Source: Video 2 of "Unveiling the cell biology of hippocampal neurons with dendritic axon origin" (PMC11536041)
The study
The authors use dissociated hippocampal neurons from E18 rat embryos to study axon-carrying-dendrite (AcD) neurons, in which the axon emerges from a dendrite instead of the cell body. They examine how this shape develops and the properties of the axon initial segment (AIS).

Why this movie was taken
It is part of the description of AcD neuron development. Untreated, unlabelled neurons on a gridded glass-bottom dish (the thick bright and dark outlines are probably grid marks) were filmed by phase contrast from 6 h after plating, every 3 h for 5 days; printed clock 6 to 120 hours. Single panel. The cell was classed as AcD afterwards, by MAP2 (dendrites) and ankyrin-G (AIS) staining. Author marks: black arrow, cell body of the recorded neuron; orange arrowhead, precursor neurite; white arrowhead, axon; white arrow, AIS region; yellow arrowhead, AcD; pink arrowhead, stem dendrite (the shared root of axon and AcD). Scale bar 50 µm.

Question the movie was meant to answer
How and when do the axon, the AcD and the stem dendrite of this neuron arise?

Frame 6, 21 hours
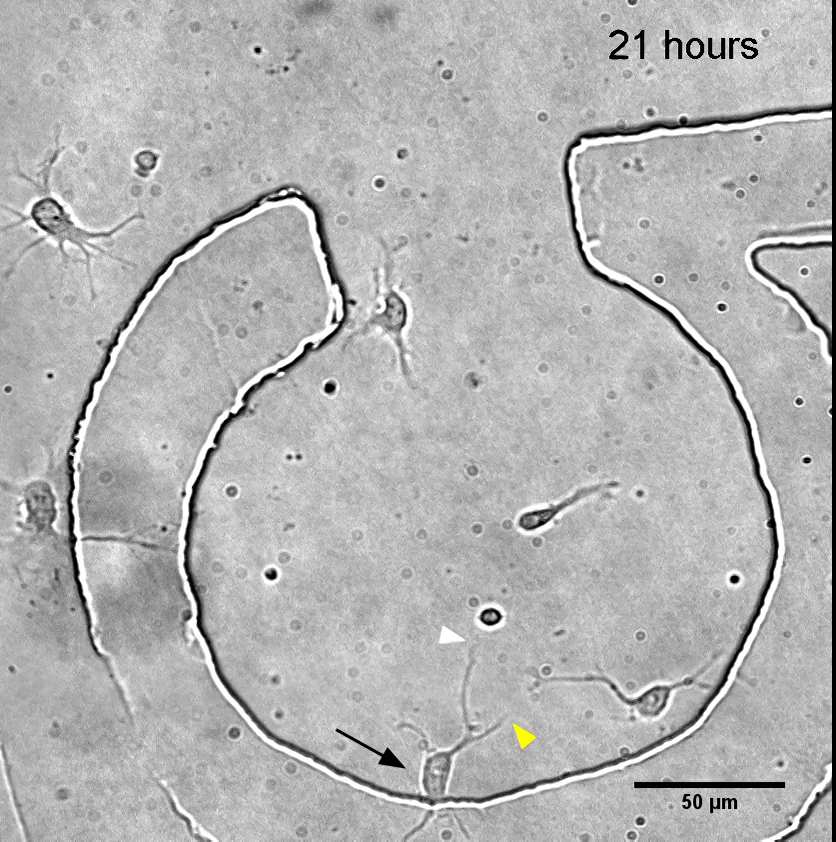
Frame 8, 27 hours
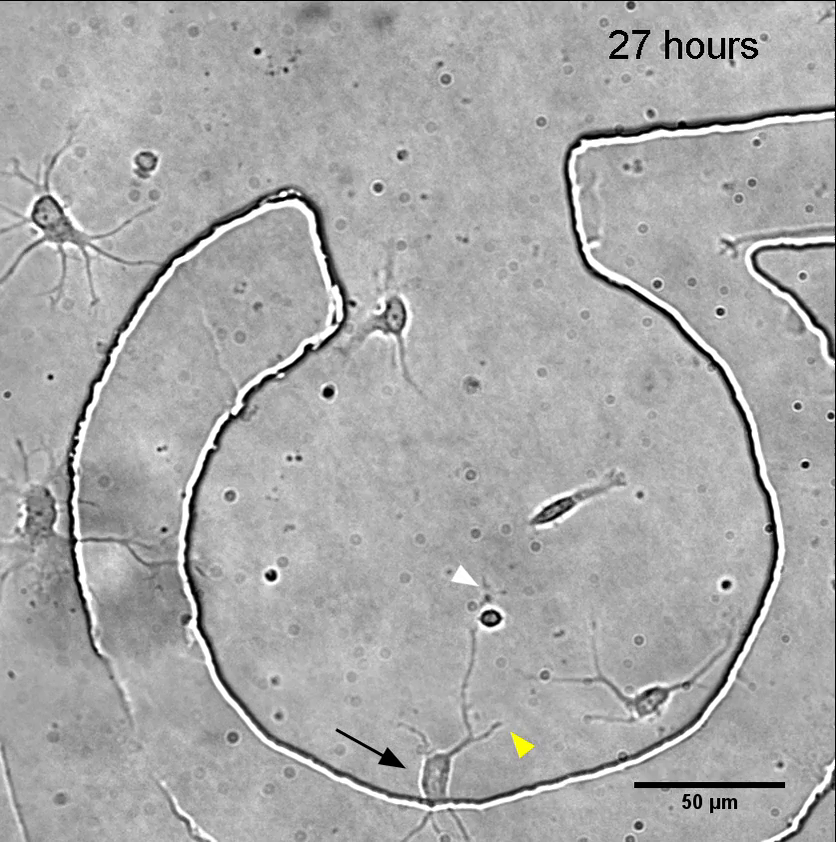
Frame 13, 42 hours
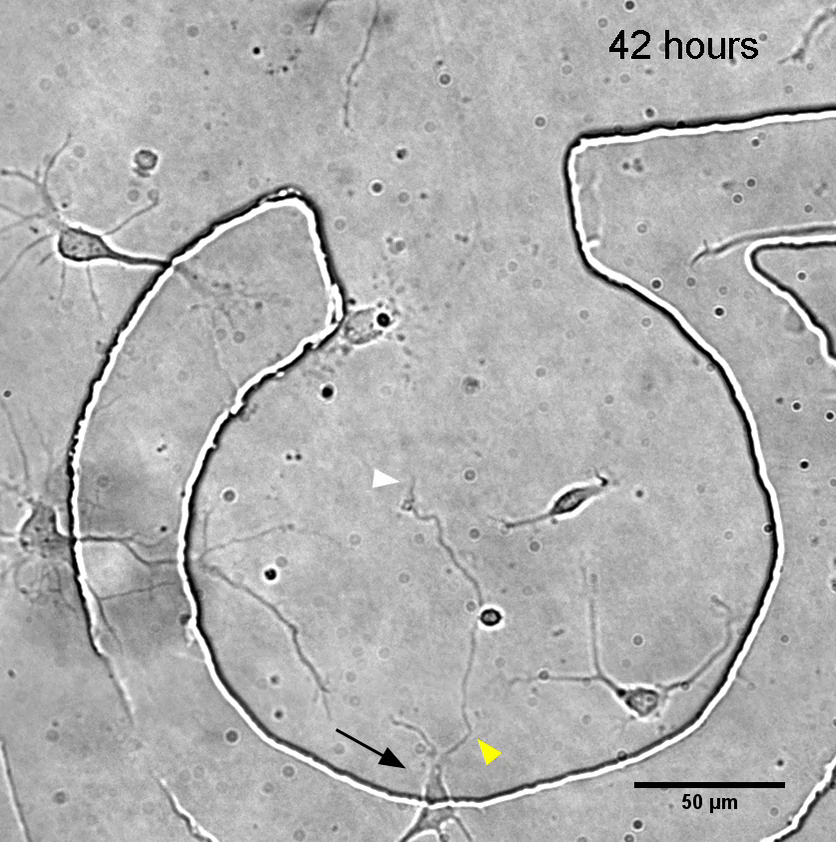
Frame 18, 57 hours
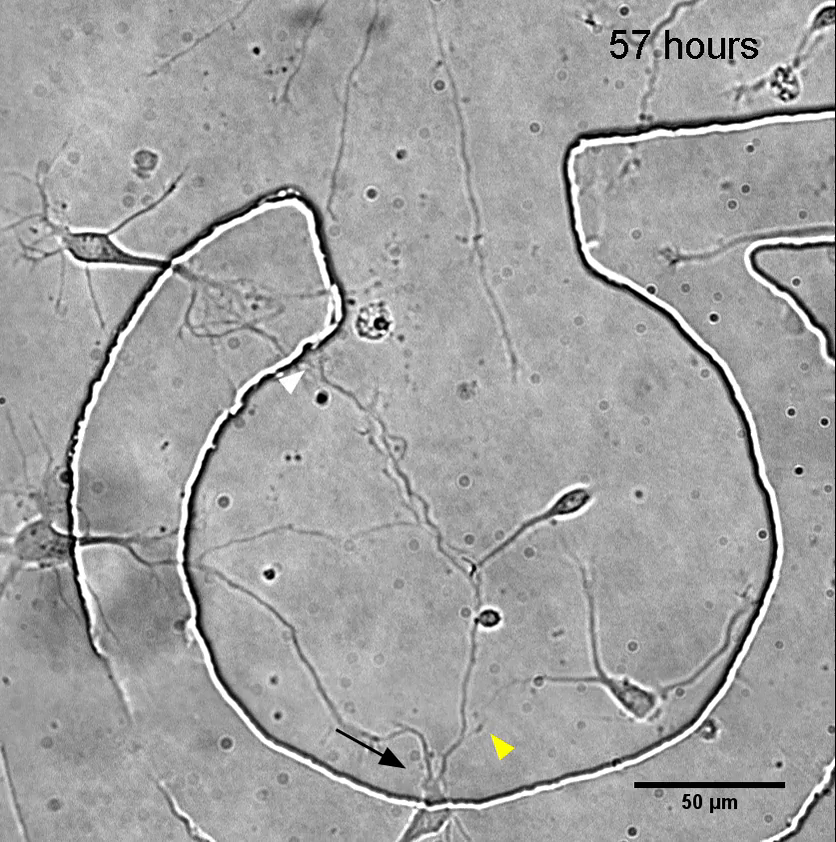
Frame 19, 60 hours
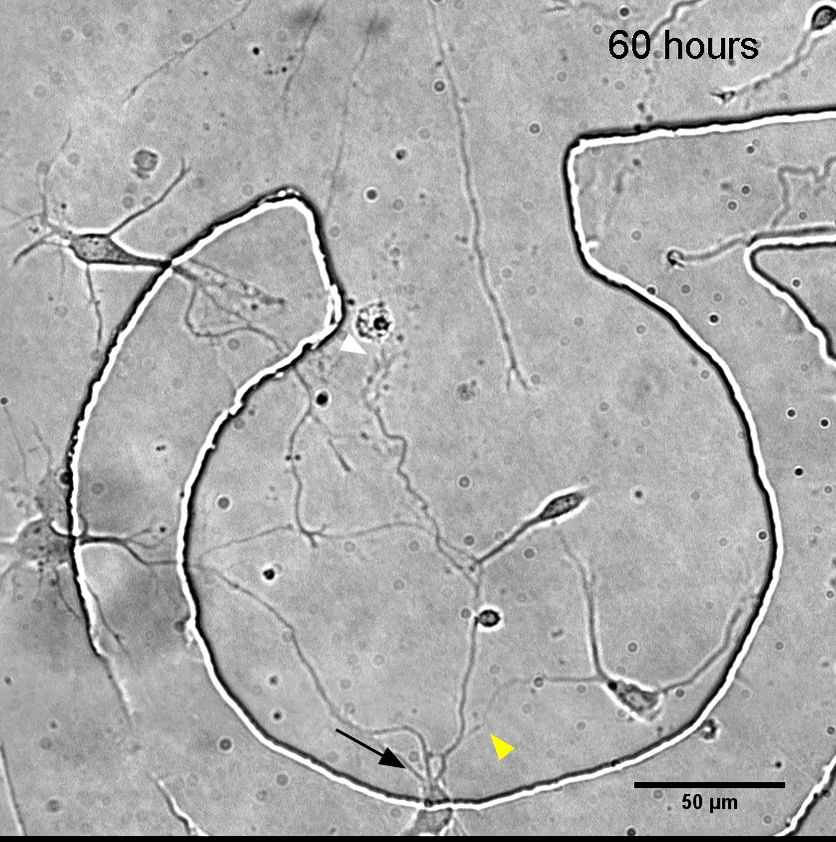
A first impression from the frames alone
The AcD is rebuilt repeatedly from one fixed branch site. Seen: after near-total loss by 36 h and further losses by 72, 84, 93 and 117 h, regrowth always starts at the same bend and no replacement branch appears elsewhere on the proximal axon. Known: microtubules, septins and organelles can mark neurite branch points. Inference: the site keeps a structural memory even when almost no branch is visible, so AcD identity may belong to the site rather than to a lasting dendrite. The bend itself could also favour branching mechanically.

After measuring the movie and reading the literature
Side branch shrinks and regrows at one bend
In one of three filmed neurons of this type, the side branch that becomes the axon-carrying dendrite dropped out of view once for about 12 hours and then grew back within about 2 µm of its old root; most later "losses" were only shortening, a second process met the axon nearby, and the source paper already describes rounds of growth and retraction.

The proposal that a fixed site stores a memory of the branch could not be tested here: no cytoskeletal marker was imaged, nothing was cut, and unbranched bends were not scored. The evidence is one clear disappearance and return, plus one borderline, of five claimed, in one of three AcD cells viewed.

What is seen in this cell: the axon precursor has a sharp bend at 9 h, before any collateral. A collateral leaves the bend at 18 h, extends to about 15 µm by 33 h, and is gone at 36 h. From 36 to 48 h a ridge filter finds nothing above background in 0 of 25 bins, while still finding the axon until 45 h; at 48 h even the axon is faint. A short stub is visible by eye at 51 h and secure from 57 h. The filter gave false positives in 5 of 20 bins before any branch existed, so the 51-54 h signals alone are weak. The median root of the later branch lies about 2.3 µm from the earlier one, and the bend has moved about 1.7 µm the same way. The new branch points in another direction, and the old path stays almost empty.

At 84, 93 and 117 h the proximal branch remains, so these are shortenings; 72 h is borderline, and at 84 h the stub may be detached from the shaft.

The claim that no other branch appears nearby fails. A sprout lies opposite at 33 h, and from 87 to 120 h a thin process meets the axon 5-6 µm beyond the bend. Its owner is unknown. A neighbour's neurite approaches along the track the later AcD follows; it may have steered the branch or be confused with its tip.

In Video 3, 0 of 2 AcD cells lost the proximal part (coarse check).

Memory is therefore not supported. Ordinary growth and retraction at a pre-existing bend, chance (roughly one in five, inference), or a remnant below resolution would all give this result.

The paper says this same collateral underwent 'several rounds of elongation and retraction' and shows its 33 h and 36 h states in Fig. S1 G; its Discussion raises stochastic growth and retraction. I found no plot of root position in Fig. 1 or S1. Branch-site enrichment of MAP7 and organelles is known in other neurons. What remains is a small detail from one cell: its mature AcD may be a second branch from the same bend. Tracking roots across the authors' 27 scored AcD neurons would show whether that is common.

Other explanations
A. A sub-resolution remnant persists at the root through 36-48 h. FOR: phase contrast at 0.33 µm/px, 3 h sampling, poor contrast at 45-48 h; stub kept in most later retractions. AGAINST: nothing above background at 36-42 h while the axon is detected; changed direction. About 0.2.
B. Chance: with one clear return, landing within about 2.5 µm of the old root on 20-30 µm of proximal neurite has roughly 0.17-0.25 probability under a uniform model (inference). Not rejected; included in the 0.6 of the ordinary reading.
C. Neighbour contact triggers the second branch. FOR: neighbour tip approaches over 42-51 h and the branch follows that track. AGAINST: one case; stub starts with a visible gap from the neighbour tip. About 0.1 as trigger; more likely as steering.
D. Structural branch-site memory. FOR: root returns to the bend; branch-site enrichment of MAP7 and organelles is known in other neurons. AGAINST: 1 event only, 0 of 2 other cells, no marker, bend predates branch, direction changed, second process 5-6 µm away. About 0.1.

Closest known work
Nearest opened: PMC11536041 (source, opened) reports the elongation/retraction rounds of this same collateral. Left as new: only that, in this one cell, the branch went out of view and returned within about 2.3 µm of its root in a new direction.
PMC6133550 (opened at passages): MAP7 at the base of 65% of branches in rat DRG axons; a molecular mark of branch sites, another neuron type, no return of a lost branch shown in what I read.
PMC8916118 (opened at passages): cryo-ET, axon branches as organelle hotspots; static. Its reference list names Tymanskyj & Ma 2019 (PMC6733548), on MAP7 preventing branch retraction via a stable microtubule boundary; title only, could not be opened, by title probably the closest mechanism for the partial retractions.
PMC10630926 (opened by keyword: no match).
Abstract only: PMC4749546 (mitochondria at dendrite branch points), PMC11703082 (gamma-tubulin at fly dendrite branch points), PMC7837678 (stochastic growth and retraction of dendrites).
No paper found, in the searches made, tracking loss and regrowth of an AcD from one root.

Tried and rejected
Drift as cause of an apparently fixed root: rejected, at most 1.4 px. Arrowheads: masked before ridge filtering. Debris near (476, 714): its angles excluded from the arc search, yet 5 of 20 bins before 18 h still exceed threshold at 40-56 degrees, so weak signals at those angles (51-54 h) were not trusted alone. Losses at 84, 93 and 117 h: rejected because the proximal ridge persists well above that false-positive level in at least two of the three inner bins. Poor root fits at 30, 51 and 84 h kept in the medians. Video 3 as repeat: not found; hand-drawn paths only approximate the neurite.

